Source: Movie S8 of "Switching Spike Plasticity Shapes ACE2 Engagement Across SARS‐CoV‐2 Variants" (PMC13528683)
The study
The authors use high-speed atomic force microscopy (AFM) to film purified spike trimers of the ancestral virus and nine variants, and separately measure their binding to the receptor ACE2.

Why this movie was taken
It is one of twelve raw recordings, apparently one per spike preparation. By the order of the list it should be Omicron BA1, but the file has no label, so the variant is not certain. The protein is a stabilised, uncleaved ectodomain lying in buffer on mica at room temperature; analysed trimers have their stalk up and three receptor-binding domains (RBDs) touching the surface. There are no cells and no fluorescence: the orange signal is AFM image contrast. The methods give about 160 ms per frame and an 80 × 80 nm field (0.8 nm per pixel). Coloured dots in some frames are manual tracking marks; green, red and cyan are probably the farthest points of the three RBDs and dark blue the spike centre. Many frames are repeated. The scale bar length is not stated.

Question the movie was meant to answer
How do the three RBDs move relative to the spike centre, how fast, and how far out do they reach?

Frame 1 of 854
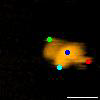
A single SARS-CoV-2 spike ectodomain lies on mica, probably Omicron BA1. Each of its three protomers contributes an S1 part, carrying an N-terminal domain and a receptor-binding domain (RBD), around a central S2 core that continues into the stalk. From structural work, each RBD swings on a flexible hinge between a down position, which buries much of its ACE2-binding surface, and an up position that exposes it. Thermal energy drives this motion, and because the ectodomain is uncleaved and stabilised, it should stay prefusion rather than refold. The experiment asks how far and how fast each RBD moves from the centre, before any receptor binds.

The trimer starts open and asymmetric: a taller body, probably the core and stalk seen end-on, has a lower, rounded lobe on one side and a thin projection on the other. If the image spans the full 80 nm, the marked RBD tips lie roughly 18 nm (green), 18 nm (red) and 14 nm (cyan) from the centre, so two already reach farther out. The streaked edge near the red-marked tip suggests that this domain moved between scan lines, although tip drag could look similar. The lower lobe could include an N-terminal domain, and one frame cannot separate stable asymmetry from a passing fluctuation.

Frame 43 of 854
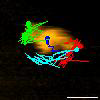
The spike is exploring many open shapes while staying one compact trimer, as expected if thermal motion drives flexible S1 hinges around a more rigid core. The body drifts about 18–20 nm overall, over half of it by frame 9, through sliding on mica, tip push or stage drift, so only RBD positions relative to the centre report hinge motion.

The green-marked RBD fluctuates on its own side, reaching roughly 15–26 nm. It forms a distinct arm at frame 9 that merges back by frame 13, and another at frame 35 that is gone by frame 37. The red-marked RBD ranges from about 13 to 28 nm and stretches out as a clear arm at frame 25. The cyan-marked RBD swings along the trimer's flank between about 11 and 21 nm until frame 39, then is marked beside the red one, about 25 nm out at frame 43. That last position falls where little protein is resolved, so marking ambiguity is possible. Each arm comes and goes without the others, so the RBDs seem to move largely independently.

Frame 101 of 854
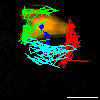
The spike holds out one S1 arm, sweeps it from side to side and draws it back, then extends it again, while the rest of the trimer stays together. From frame 59 the green-marked protomer has a rounded lobe joined to the core by a dimmer neck. Its tip stays about 17–25 nm from the centre but travels sideways by up to 15–17 nm between alternate frames (63–71), then merges back by frame 91. This to-and-fro sweep on a fixed radius is what a tethered hinge would produce, and its reversal argues against unfolding or S1 loss. The lobe looks about 13–15 nm wide, too broad for an RBD alone, so tip broadening or an accompanying N-terminal domain probably contributes. A new lobe pushes out on the same side by frames 97–99, reaching about 22 nm.

The cyan-marked RBD ranges from about 10 to 20 nm, with faint, streaked protein beside it near frame 82, as expected for a domain moving faster than the scan. Between frames 91 and 101 the centre shifts about 8 nm and the body flattens, suggesting that the trimer slipped or tilted on mica.

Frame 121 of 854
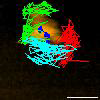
The trimer redistributes its S1 domains around a nearly stationary core: the marked centre stays within about 2–3 nm, so the changes in outline are mostly internal. On the red-marked side, protein that stretched sideways at frame 101 shortens, leaves a streaked projection at frames 108–111, and fills in toward the cyan-marked side by frame 121. The red-marked tip is probably about 18–20 nm out. The flattening I linked to slipping or tilting therefore reversed, and was probably at least partly S1 extension.

The green-marked RBD meanwhile reaches outward from about 17 nm at frame 108 to 21–22 nm by frames 111–114. Faint, streaked protein lies near its tip, as expected for a thin, fast-moving domain, and a dim lobe still joins it to the core at frame 121.

The accumulated tracks occupy three largely separate sectors, consistent with tethered hinges making local excursions. Drift of the centre broadens those sectors, and the marks hide the cyan-marked RBD too well to judge its motion.

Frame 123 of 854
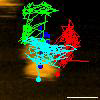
The whole spike relocates rather than opening: the marked centre jumps roughly 25-31 nm within two frames, and all three RBDs move with it in the same order around the core. A streaked object, probably another protein, enters at the corner of the field at the same time. A shift of the scanned area or a cut in the recording therefore seems likelier than a hinge-driven event, although a slide or tip push on mica cannot be excluded.

Relative to the new centre, the red-marked RBD lies about 15 nm out and the cyan-marked one about 10 nm. The green-marked tip, partly hidden by tracks, is probably near 21 nm. These distances stay within or close to earlier ranges, and a dimmer lobe still sits beside the taller core on the green-marked side. The trimer thus appears intact, with no sign of S1 loss. From here, the accumulated tracks mix displacement with hinge motion, so their spread no longer measures RBD reach.

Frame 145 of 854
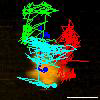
The spike's S1 domains change sides around a core that stays near its new site, its marked centre shifting by only about 5–8 nm. On the red-marked side, faint streaked protein at frame 127 becomes a solid lobe at frame 130, smears at 134, returns at 138, then draws in by 145. This repeated extension fits an S1 arm fluctuating thermally on its hinge, though trimer rocking could contribute. The red-marked tip reaches about 21–24 nm, farther out than at frame 123.

The cyan-marked RBD stays about 14–17 nm out but sweeps around the core, jumping some 25 nm between frames 127 and 130. The new lobe appears near its former position, so the two RBD identities may have been exchanged in marking. The green-side lobe shrinks by frame 145, with its tip hidden.

The streaked neighbour changes position relative to the spike and vanishes, so it is probably one or more mobile proteins; its entry was weak evidence for my scan-shift explanation.

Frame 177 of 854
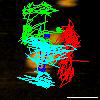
The spike shifts its mass from the cyan-marked side toward the green-marked side, both by creeping across the mica and by extending an S1 arm. The marked centre moves about 10 nm that way in small steps up to frame 172, unlike the abrupt jump at frame 123. On the cyan-marked and red-marked sides, solid protein thins to streaks and then clears.

On the green-marked side, a streaked projection at frame 161 becomes a distinct lobe by 172 and persists at 177, with its marked tip about 25 nm from the centre, near the top of its earlier range. Probably a hinge fluctuation became slow enough to be imaged. Tracks hide any neck, so a separate protein landing beside the core is also possible. The cyan-marked RBD draws in to about 9 nm at frame 150, then returns to about 13–14 nm; the red-marked tip is hidden.

A protein entering at the field edge moves opposite to the spike, so whole-field drift alone cannot explain both motions.

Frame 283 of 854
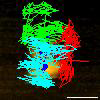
The spike holds its new position while S1 arms flicker on two sides, and only later slips back to ground it occupied earlier. The marked centre creeps about 5 nm farther by frame 205 and stays there to about frame 247.

The green-side lobe is solid at frame 195, streaked at 199–205, back at 207, streaked again, solid at 221–225 and gone by 231. An S1 arm swinging in and out could do this, but the green-marked tip lies up to about 28 nm out at frames 187–197, beyond most earlier values, so a separate, loosely held protein remains possible. The cyan-marked RBD pushes out as a lobe at frames 201, 211 and 223, reaching about 18–22 nm, and draws in to about 10 nm between these excursions.

From about frame 250 to 271 the centre moves roughly 12 nm away from the green-marked side in short steps. The protein on the cyan-marked flank fades as a solid body appears on the red-marked side and strengthens by 283. That body lies close to the new centre, so it probably includes core rather than only an extended RBD. Neighbouring protein enters at the trailing edge of the field around frames 255–261, so drift of the scanned area may explain the shift as well as a slide on mica or tip push.

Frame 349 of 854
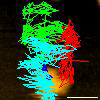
The spike creeps farther from its green-marked side, with its front appearing to shift before its rear. Protein first stretches forward between frames 294 and 305, then the marked centre steps about 9 nm by frame 316 and holds. By frame 349 the front has thickened and the old rear has cleared. An S1 contact could reach forward and grip the mica before trailing contacts release, but rocking, tip push or drift of the scanned area could look similar.

A small patch behind the core, where the green-marked RBD sits about 17–19 nm out at frame 305, is gone by 316. Later green marks lie farther forward, favouring an arm drawn in after the core over S1 loss. The red-marked tip reaches about 19 nm. The cyan-marked RBD lies about 13–15 nm out around frame 316, and its tracks then meet the field edge, so its later maximum reach may be cut short.

Neighbouring protein comes in along the edge the spike is moving away from, as drift of the scanned area would predict. It also shifts much farther sideways than the spike, so it must move on its own as well, and it cannot serve as a fixed reference.

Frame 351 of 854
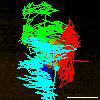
The whole spike relocates as one body, about 25 nm back toward its green-marked side, rather than opening or losing an S1 arm. The solid protein that had crept to the field edge is gone by frame 351, and protein reappears among the older tracks. The cyan-marked RBD's new track runs about 25 nm the same way, with parallel traces on the red-marked side.

Hinge motion could not carry the core and RBDs this far together. The operator probably recentred the scan: the jump moves the trimer away from the edge, runs along the same slow-scan axis as the jump at frame 123, and takes the protein in the far corner out of the field, as a whole-field offset predicts. A slide on mica or tip push remains possible.

If the centre moved with the body, the cyan-marked and red-marked tips each lie roughly 18 nm out, within their earlier ranges. The green-marked tip and the new centre are hidden by tracks, so reach and intactness cannot be fully checked, though nothing visible is left behind at the old site.

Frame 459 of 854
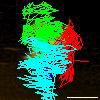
The spike extends its red-marked S1 arm, then shifts as a body toward its green-marked side, where a second arm opens. Dim protein on the red-marked flank at frames 369–387 grows into a blurred projection by 405, with its marked tip roughly 20 nm from the probable centre. The flank then clears between about frames 417 and 441, but the red-marked tip stays about 17–20 nm out while it and the newest centre marks both move several nanometres toward the green-marked side. So the clearing probably reflects translation or rocking of the trimer more than withdrawal of that arm. The blur and range match earlier excursions, so thermal hinge motion remains likely for the extension itself.

The green-marked RBD then pushes onto new ground from about frame 441, reaching about 21 nm at 443 with streaked protein beneath its tip, and sweeps sideways by 459. A separate patch appears on the far cyan-marked flank by frame 451, about 25 nm from the last clear centre mark. It could be an extended S1 domain or a neighbour, since streaks lie at the nearby field edge. Tracks hide the current centre, so final reaches are uncertain.

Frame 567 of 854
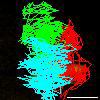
The spike shifts its mass to its red-marked flank, and the S1 arm there then sweeps back and forth around that side. The protein seen through the green tracks fades by frame 477 and the patch on the far cyan-marked flank has almost gone by then, so neither was lasting. Protein appears on the red-marked flank from frame 483 and becomes a broad body by 507, while the place that had marked the core dims. So the core probably moved with the arm, by a slide, rocking or scan drift.

The red-marked tip then alternates between the outer flank (frames 507, 527, 533, 567) and the cyan-marked side (523, 531, 549, 561–563), with jumps of up to about 20 nm between alternate frames. The flank body vanishes by frames 545–547 and partly returns by 551, 559 and 567, while at 561–563 a lobe sits farther round under the red tip. This quick to-and-fro motion fits a tethered arm better than S1 loss. The red and cyan tracks converge at 549, so identities may have been exchanged. The cyan-marked RBD now crosses the former centre; the current centre is hidden, so true reach cannot be measured.

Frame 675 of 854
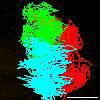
The spike works its red-marked S1 arm beside a settled core, then relocates as a whole. Protein showing through gaps in the cyan tracks stays in place from frame 567 to 643, probably marking the core. Meanwhile the red-marked tip keeps swinging between the outer flank (frames 577, 633) and the side next to the cyan-marked RBD (585, 623), with streaked or blurred protein around it. This fits a hinged S1 arm sweeping around a steadier core, so the body seen at 567 was probably more arm than core.

Between frames 643 and 645 those core gaps go dark and protein appears among the green tracks, about 30 nm away. All three RBDs then add tracks around this site in the same order, so the trimer probably remains intact. Hinge motion cannot carry everything that far. The jump runs along the slow-scan axis, as the earlier ones did, and protein seen at the field edge until 643 is gone afterwards, so scan recentring is likely, although a recording cut, slide or tip push is possible.

The arms stay active at the new site. The green-marked tip crosses about 15 nm between frames 645 and 647, a lobe under the cyan-marked tip juts out at 649–651 and is gone by 653, and the red-marked tip reaches outward at 665–667. Dense tracks still hide true reach.

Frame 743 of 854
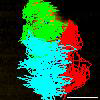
The spike mostly holds its new site while its RBDs make brief excursions, then shifts toward its green-marked side late in the interval. Through frame 731 the green-marked RBD mostly fills gaps in ground it has already covered, touching the field edge by about frame 701, and the cyan-marked RBD adds only a short outward spur. The red-marked arm behaves differently: a distinct lobe juts out under its tip at frame 705 and is gone by 707, then protein spreads that way again at 735. Such brief, repeated excursions are expected for hinged domains moving thermally.

By frame 743 the green tracks run along the field edge, the red-marked RBD fills the outer end of its sector, and a probable new centre mark lies roughly 12–15 nm toward the green side. Protein between these two sectors brightens and spreads toward the red-marked tip. Shared movement favours a slide, rocking or a scan offset over one arm opening. From that centre both tips would lie about 18 nm out, within earlier ranges, but the edge may cut off the green-marked RBD's maximum reach.

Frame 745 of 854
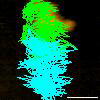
The spike shows no clear conformational change over these two frames. The red-marked RBD's accumulated tracks and the recent centre marks disappear together between one frame and the next, so this is an editing change, not S1 loss.

It does expose protein that was hidden: a rounded lobe, about 10 nm across where visible, at the outer end of the red-marked sector. The lobe continues toward the protein showing among the green tracks. Its middle lies about 17 nm from the last probable centre and its outer edge about 22 nm, within the red-marked RBD's earlier range. It is probably that protomer's S1 arm extended from an intact trimer, though tracks hide the connection. The rest of that sector holds no resolved protein, so its broad spread recorded past drift and excursions.

Green and cyan tracks also meet beneath the former red ones, so the sectors overlap more than I described at frame 121, through trimer displacement, wide RBD sweeps or exchanged marks.

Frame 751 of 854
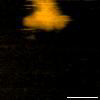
The spike is still an open trimer, with flexible S1 arms moving around a taller core. As the green and then the cyan tracks are erased, an editing step, one continuous body appears. The red-side lobe from frame 745 joins it directly, which supports my reading of that lobe as an attached S1 arm. The mica under the cyan tracks is bare, so no large S1 piece was left behind when the spike relocated.

The arms rearrange quickly. At frame 748 protein slants from the field edge to a red-side lobe. By 751 that lobe has shifted about 8–10 nm, and a second lobe, possibly the cyan-marked RBD with its N-terminal domain, has pushed out on the opposite flank. Both tips lie roughly 19 nm from the apparent core, within earlier ranges. Protein in the corner above the new lobe thins to streaks, so one arm may have swung down, though rocking of the trimer or a recording cut could look similar. The green-marked side runs off the field, hiding its reach.

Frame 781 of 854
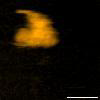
The spike keeps throwing out and withdrawing S1 arms, and ends as an intact trimer with three projections. Both side lobes of frame 751 are drawn in by frame 753. New projections then appear on one flank or the other from image to image (757, 759, 761–763, 767) and often smear into streaks, as expected for thermally driven hinges, some moving faster than the scan. Through frame 773 the body also creeps about 6 nm toward the field edge.

Between frames 773 and 775 the whole trimer moves about 20 nm back into the field, almost purely along the slow-scan axis. Scan recentring is therefore likely, although a slide or tip push is possible. The formerly cut-off green-marked side becomes visible, still attached.

The core then stays within a few nanometres while a rounded S1 lobe swings roughly 12–14 nm around it between 777 and 781, favouring hinge motion over sliding. Streaks of loose protein cross the mica beside it at 779. At 781 two lobes reach about 17–19 nm. A thin, hooked arm on the formerly hidden side reaches about 25 nm, near the top of earlier ranges, but could instead be a tilted stalk. Without marks, RBD identities are uncertain.

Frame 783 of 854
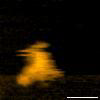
The whole spike relocates again, about 28 nm farther into the field, with its three-projection layout largely preserved. The core and lobes move the same way together, along the slow-scan axis with almost no sideways shift, which is too far for hinge motion. The background also changes abruptly part-way down the image, so a scan adjustment is likely, although a slide or tip push remains possible.

On top of this shift, the S1 arms remain mobile. The rounded lobe on one lower flank narrows and reaches about 19–20 nm from the apparent core, compared with roughly 16–18 nm before. The opposite flank sharpens into a streaked point about 20 nm out. The hooked arm of frame 781 is no longer resolved. In its place are a dim cap and two isolated streaks, each only a couple of scan lines thick. Protein probably swung under the tip there for a few milliseconds at a time, though unstable tip tracking could look similar. The rapid loss of shape fits a mobile S1 arm, but a swinging stalk remains possible: in other high-speed AFM work, spikes lying sideways on mica showed a trackable stalk beside the three RBDs (PMC9789309). S1 loss is not evident.

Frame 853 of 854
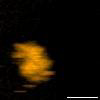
The spike stays nearly in place, its centre creeping about 5 nm, while its S1 arms change shape between almost every image examined. The end that showed only a cap and streaks at frame 783 is a solid hooked arm by 785, straight at 787–789, a rounded lobe on a narrow neck at 791–793, straight at 795 and hooked again at 797–801, 847 and 851. The protein there stayed attached and swings between bent and straight shapes.

The other projections behave the same way. A point on one flank reaches about 20–22 nm at frames 801, 827, 833 and 847 but only 15–16 nm at 797, 811 and 825. The opposite lower lobe ranges from about 14 to 23 nm, and a small patch near the pointed flank repeatedly separates and rejoins. Reach in one image does not predict reach in the next one sampled, so these motions relax within a few tenths of a second. The point and the lower lobe extend independently, whereas the point and the hooked arm tend to extend together, perhaps because the whole trimer rocks.

These reversals, all within earlier ranges, support thermal hinge motion in an intact prefusion trimer. Isolated streaks below the core at the end could be a briefly extended domain or loose protein. Without marks, RBD identities remain uncertain, and one projection could be the stalk.

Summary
Each protomer of the spike carries an S1 part (N-terminal domain plus RBD) hinged on a sturdier S2 core, and thermal energy keeps these arms moving. At the nominal 160 ms per frame the movie spans about 137 s. Alternate frames all differ, so if the repeated frames come in pairs the true span is nearer 68 s, and the times below are upper values.

The trimer, probably Omicron BA1, starts open and asymmetric (frame 1). One arm holds out a necked lobe and sweeps it from side to side before merging back (frames 59–91, about 9–15 s). A green-side lobe flickers in and out at frames 161–231 (26–37 s), and the red-marked arm swings to and fro at 507–633 (81–101 s). With the marks gone, several arms reshape from image to image (749–853, 120–136 s).

The body also creeps, notably at frames 250–271 and 294–349 (40–56 s). It jumps 20–30 nm at frames 121–123, 349–351, 643–645, 773–775 and 781–783, each time along the slow-scan axis, so most or all of these jumps are probably scan recentring. Arms that blurred or disappeared were often seen again, and I saw no clear S1 loss or refolding. The spike appears to end as an intact, still flexing prefusion trimer.

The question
The movie answers partly. Reach is the best supported: over frames 1–99 the marked green and red tips lay mostly 12–25 nm from the centre (typically 19–20 nm) and the cyan tip mostly 10–20 nm (typically 14 nm). This assumes an 80 nm field, which fits a scale bar of the same length labelled 25 nm in a companion movie. Values near 28 nm are doubtful. Unmarked projections reached about 14–25 nm (frames 775–853). For ancestral spike on mica, others measured 10–20 nm (PMC9789309).

Speed can be estimated. Marked tips typically moved 6–8 nm relative to the centre between alternate frames, or roughly 20–50 nm/s depending on how frames repeat, against a published 40–45 nm/s (PMC9789309). Sampling misses faster motion, and streaks suggest some on the millisecond scale. The RBDs sweep reversibly and mostly on their own sides (frames 1–121). Later, accumulated tracks mix hinge motion with displacement, hide the centre and may exchange identities. Without other variants or binding data, the movie cannot link this motion to variant or ACE2 affinity.

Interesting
1. *The trimer may walk.* Its front seemed to advance before its rear cleared (frames 294–349), so S1 contacts may grip and release the mica in turn. Confidence is low: the movement ran along the slow-scan axis, neighbouring protein entered on the trailing side, and the scan was probably recentred straight afterwards, all as scan drift would predict. Use a fixed particle as reference, rotate the scan direction, and vary tip force and surface charge.

2. *S1 may swing as one unit.* The necked lobe was about 13–15 nm wide (frames 59–89), too broad for an RBD alone, so the N-terminal domain may move too. That would make tip distance a measure of more than RBD opening. Confidence is moderate, since tip broadening contributes. Label the N-terminal domain with a Fab, or lock the RBDs down with disulfides.

3. *Extension and swinging may have different lifetimes.* The necked lobe stayed out for about 15 successive sampled images (frames 59–89) while its tip swept sideways, whereas late arms changed reach so fast that one sampled image did not predict the next (783–853). A long-lived open state with fast swinging inside it could help receptor capture. Confidence is low to moderate, because mica contacts could hold an arm out. Measure dwell times with faster line scans on different surfaces, and use single-molecule FRET in solution.

